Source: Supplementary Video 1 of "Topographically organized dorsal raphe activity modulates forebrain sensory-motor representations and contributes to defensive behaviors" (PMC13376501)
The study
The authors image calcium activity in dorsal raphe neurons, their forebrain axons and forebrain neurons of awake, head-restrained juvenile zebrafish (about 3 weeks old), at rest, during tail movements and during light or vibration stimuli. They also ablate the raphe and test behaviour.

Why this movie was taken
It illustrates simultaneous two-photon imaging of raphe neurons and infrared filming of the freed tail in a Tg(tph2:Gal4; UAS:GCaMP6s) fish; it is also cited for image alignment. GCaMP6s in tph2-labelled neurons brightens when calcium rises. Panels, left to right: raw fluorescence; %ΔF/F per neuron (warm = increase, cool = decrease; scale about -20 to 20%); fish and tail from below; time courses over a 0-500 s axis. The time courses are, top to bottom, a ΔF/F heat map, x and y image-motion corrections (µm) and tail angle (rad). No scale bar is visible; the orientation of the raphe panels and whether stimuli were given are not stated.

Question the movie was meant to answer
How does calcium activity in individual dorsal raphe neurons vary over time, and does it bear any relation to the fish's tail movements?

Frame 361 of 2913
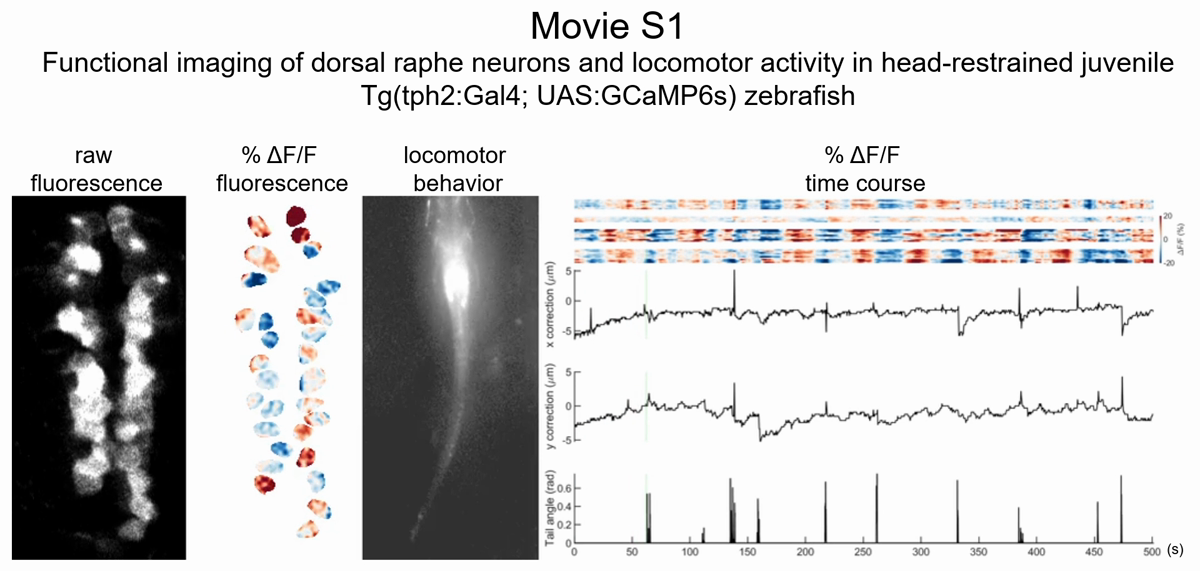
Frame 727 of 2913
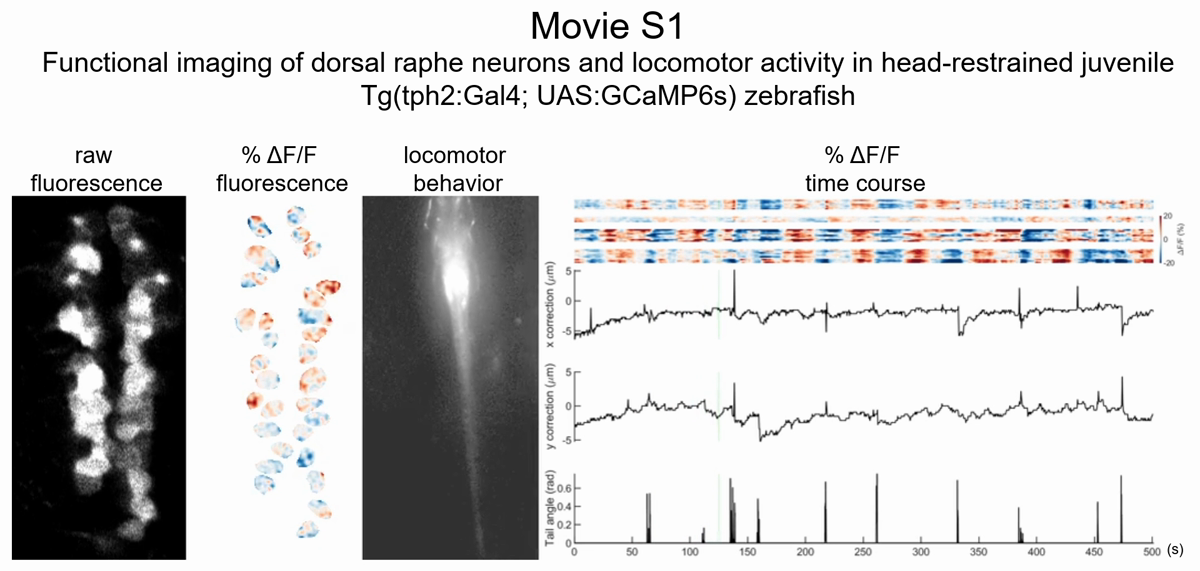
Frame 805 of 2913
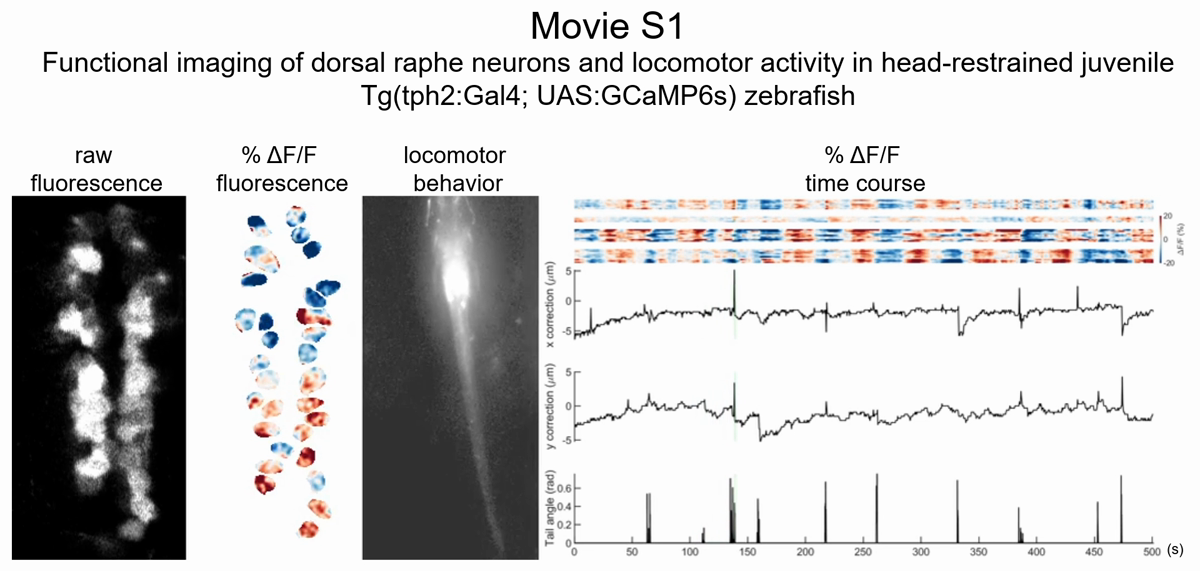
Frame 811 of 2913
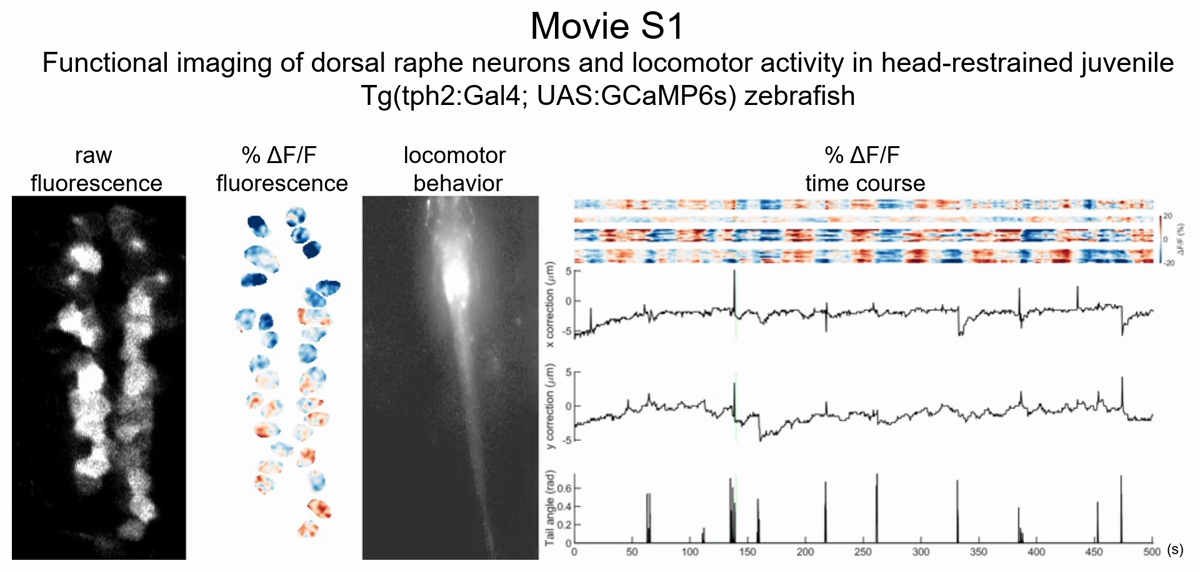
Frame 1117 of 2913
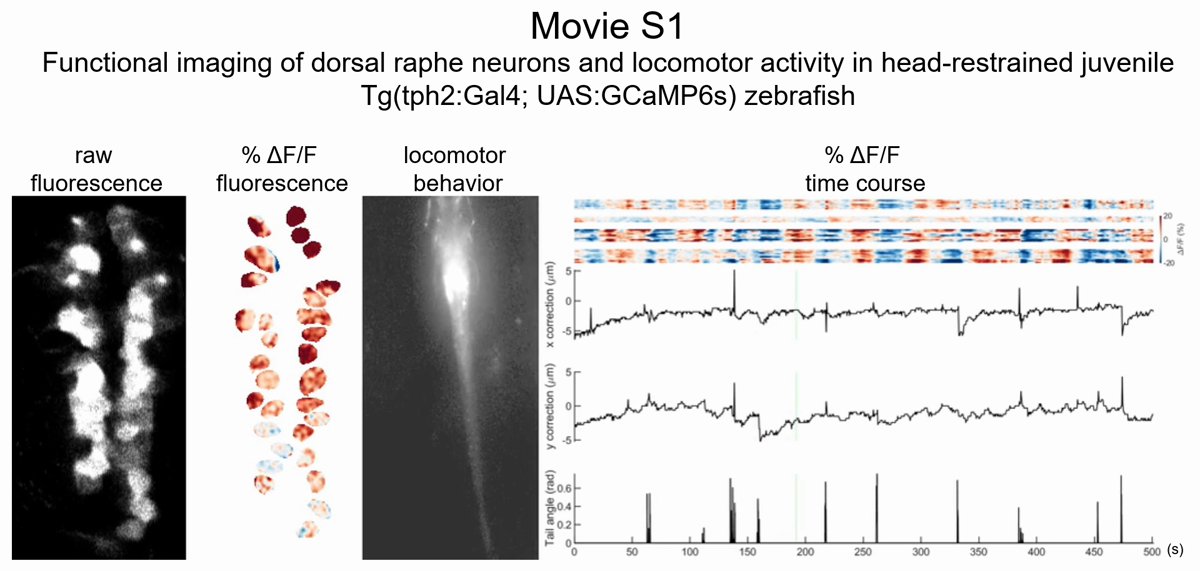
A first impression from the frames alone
An end pair stays high until a bout, then collapses to deeply low, as if movement resets it. Seen: the end pair, or at least one of its cells, is raised in frames 333-361 (bout near 62 s), 749 (before 134-136 s), 1497 (before 262 s), 1913 (before 332 s), 2162-2245 (385 s) and 2569-2578 (before 452 s, mildly raised by then). It is low in the following frames 416, 805-832, 1580, 1996, 2281 and 2661. It is often high while the mid-column cells are weak, mixed or already low, so it is not just the shared rhythm. Exceptions: it was already low before the 158 and 217 s bouts and only weakly raised before 473 s. Known: zebrafish raphe neurons can be inhibited by swim commands. Inference: these cells may carry a slowly building state that movement terminates. The notes average over the whole end and do not separate this pair's pre-bout high. The cells are dim, so a focus shift at each bout could mimic the drop.

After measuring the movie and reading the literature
Front raphe neurons dim after most tail flicks
In this one fish, two faint neurons at the front of the dorsal raphe were dimmer after 9 of 10 tail movements, which matches the movement-related inhibition of front raphe neurons that the authors already report; nothing shows that the cells were building up towards the movement.

Two tests that this finding needs cannot be run: a calcium-insensitive reference for focus, and another fish. One that could be run, whether the pair is specially high before bouts, came out against it.

What is seen: I segmented 31 cells and read each from the ΔF/F panel and the raw panel. The two end cells are dim but unsaturated and move together. They are lower after 9 of 10 tail bouts than before, in both measures; the last bout is the exception. Shuffled bout intervals or random times rarely match this (p 0.0013 or less), and 6 of 7 bouts still show it when those preceded by a clear fall are removed. High starts fall by 23.5 across a bout but by 2.6 without one. The named frames mostly hold the values claimed.

What is not supported: a state that builds until movement ends it. The pair exceeds its median before 7 of 10 bouts, but was already falling before 5 of 10. Compared with other moments more than 20 s after a bout, its level is at chance (AUC 0.52, p = 0.40), and falls occur without bouts near 30 and 191 s. The drop grows with the starting level, and raw levels afterwards range widely; the uniform "reset" is partly a clipped colour scale. The pair is not special: the opposite tip cell drops in 9 of 10.

Focus remains open. Dim posterior cells 26 and 29 also fall at nearly every bout, which a focus or spill-over artefact might give, and the image match worsens at three bouts. Against it, other unsaturated cells show small or mixed changes, drop size relates weakly to image match, the largest drop comes with little lateral shift, and a large shift comes with no drop.

The paper reports the main phenomenon. Thirty-eight percent of raphe neurons are inhibited by bouts, mainly dorsal-anterior, in 12 fish. Fig. 2D shows what looks like this plane, with the tip cells darkest blue, and Fig. 2C shows inhibited cells sinking at bouts and climbing between. Fig. 2F and S4M show a slow fall and recovery; Fig. S2 shows swings without movement. An older larval study finds light-inhibited tph2 neurons in the same rostral region.

Best reading, for these cells in this fish: the published movement-related inhibition, then recovery and spontaneous swings. The mechanism is untested here. Nothing new is claimed.

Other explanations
1. Local focus shift or neuropil/spill-over at each bout (about 0.13 as the main cause). For: dim ROIs 1, 2, 3, 26 and 29 fall at 8-10 of 10 bouts; a ring round the pair follows it (r = 0.94) and image match before/after falls to 0.913-0.922 at three bouts versus a bout-free mean of 0.971, minimum 0.947; pair versus y correction r = 0.47 raw. Against: other unsaturated ROIs 22, 24, 30 and 31 show small or mixed changes; drop size relates only weakly to image match (r = 0.39, n = 10); the largest drop (386 s) has little x/y shift, the large shift at 478 s has no drop; half-fall usually takes seconds. Not excluded.
2. A slowly building state that movement terminates (about 0.05). For: high (>3%) before 6 of 10 bouts, post-bout ΔF/F below zero in 9 of 10. Against: already falling before 5 of 10; conditional AUC 0.52; falls without bouts; bouts at 158 and 218 s with no high; the same behaviour in ROI 2.
3. Coincidence of slow swings with bouts: unlikely for the drop (p 0.0013 or less), adequate for the pre-bout high. The clipped colour scale (near ±18) makes the lows look like a uniform reset; raw post-bout levels run from -57 to +6/+9.

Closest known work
PMC13376501 (source; opened in parts): nearest. Same effect, same zone, 12 fish. Left over: only whether the pre-bout level predicts a bout, and this movie gives no good support for it, so nothing is claimed as new.
PMC4751628 (opened at passages): rostral tph2 raphe neurons in larval zebrafish are active in darkness and inhibited by light; same region and sign, different trigger.
PMC11022313 (opening only): anterior raphe inhibited by light.
PMC13384494 (opening only): raphe serotonin neuron activation induces quiescence.
Swim-command inhibition of larval raphe neurons is recalled from the literature, not found by the searches; a lead only.

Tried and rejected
Came out against the first reader's reading: conditional pre-bout AUC, pre-bout trend, uniqueness of the pair across all 31 ROIs, uniform reset level in raw, search for falls without bouts.
Came out for the drop: circular shifts, interval shuffle, random times, exclusion of early-fall and tiny bouts, matched bout-free windows.
Came out mixed: ring, sharpness, image match and dim-cell controls for focus.
Could not be run: red reference, volumetric imaging, paralysed fictive swimming, other fish.

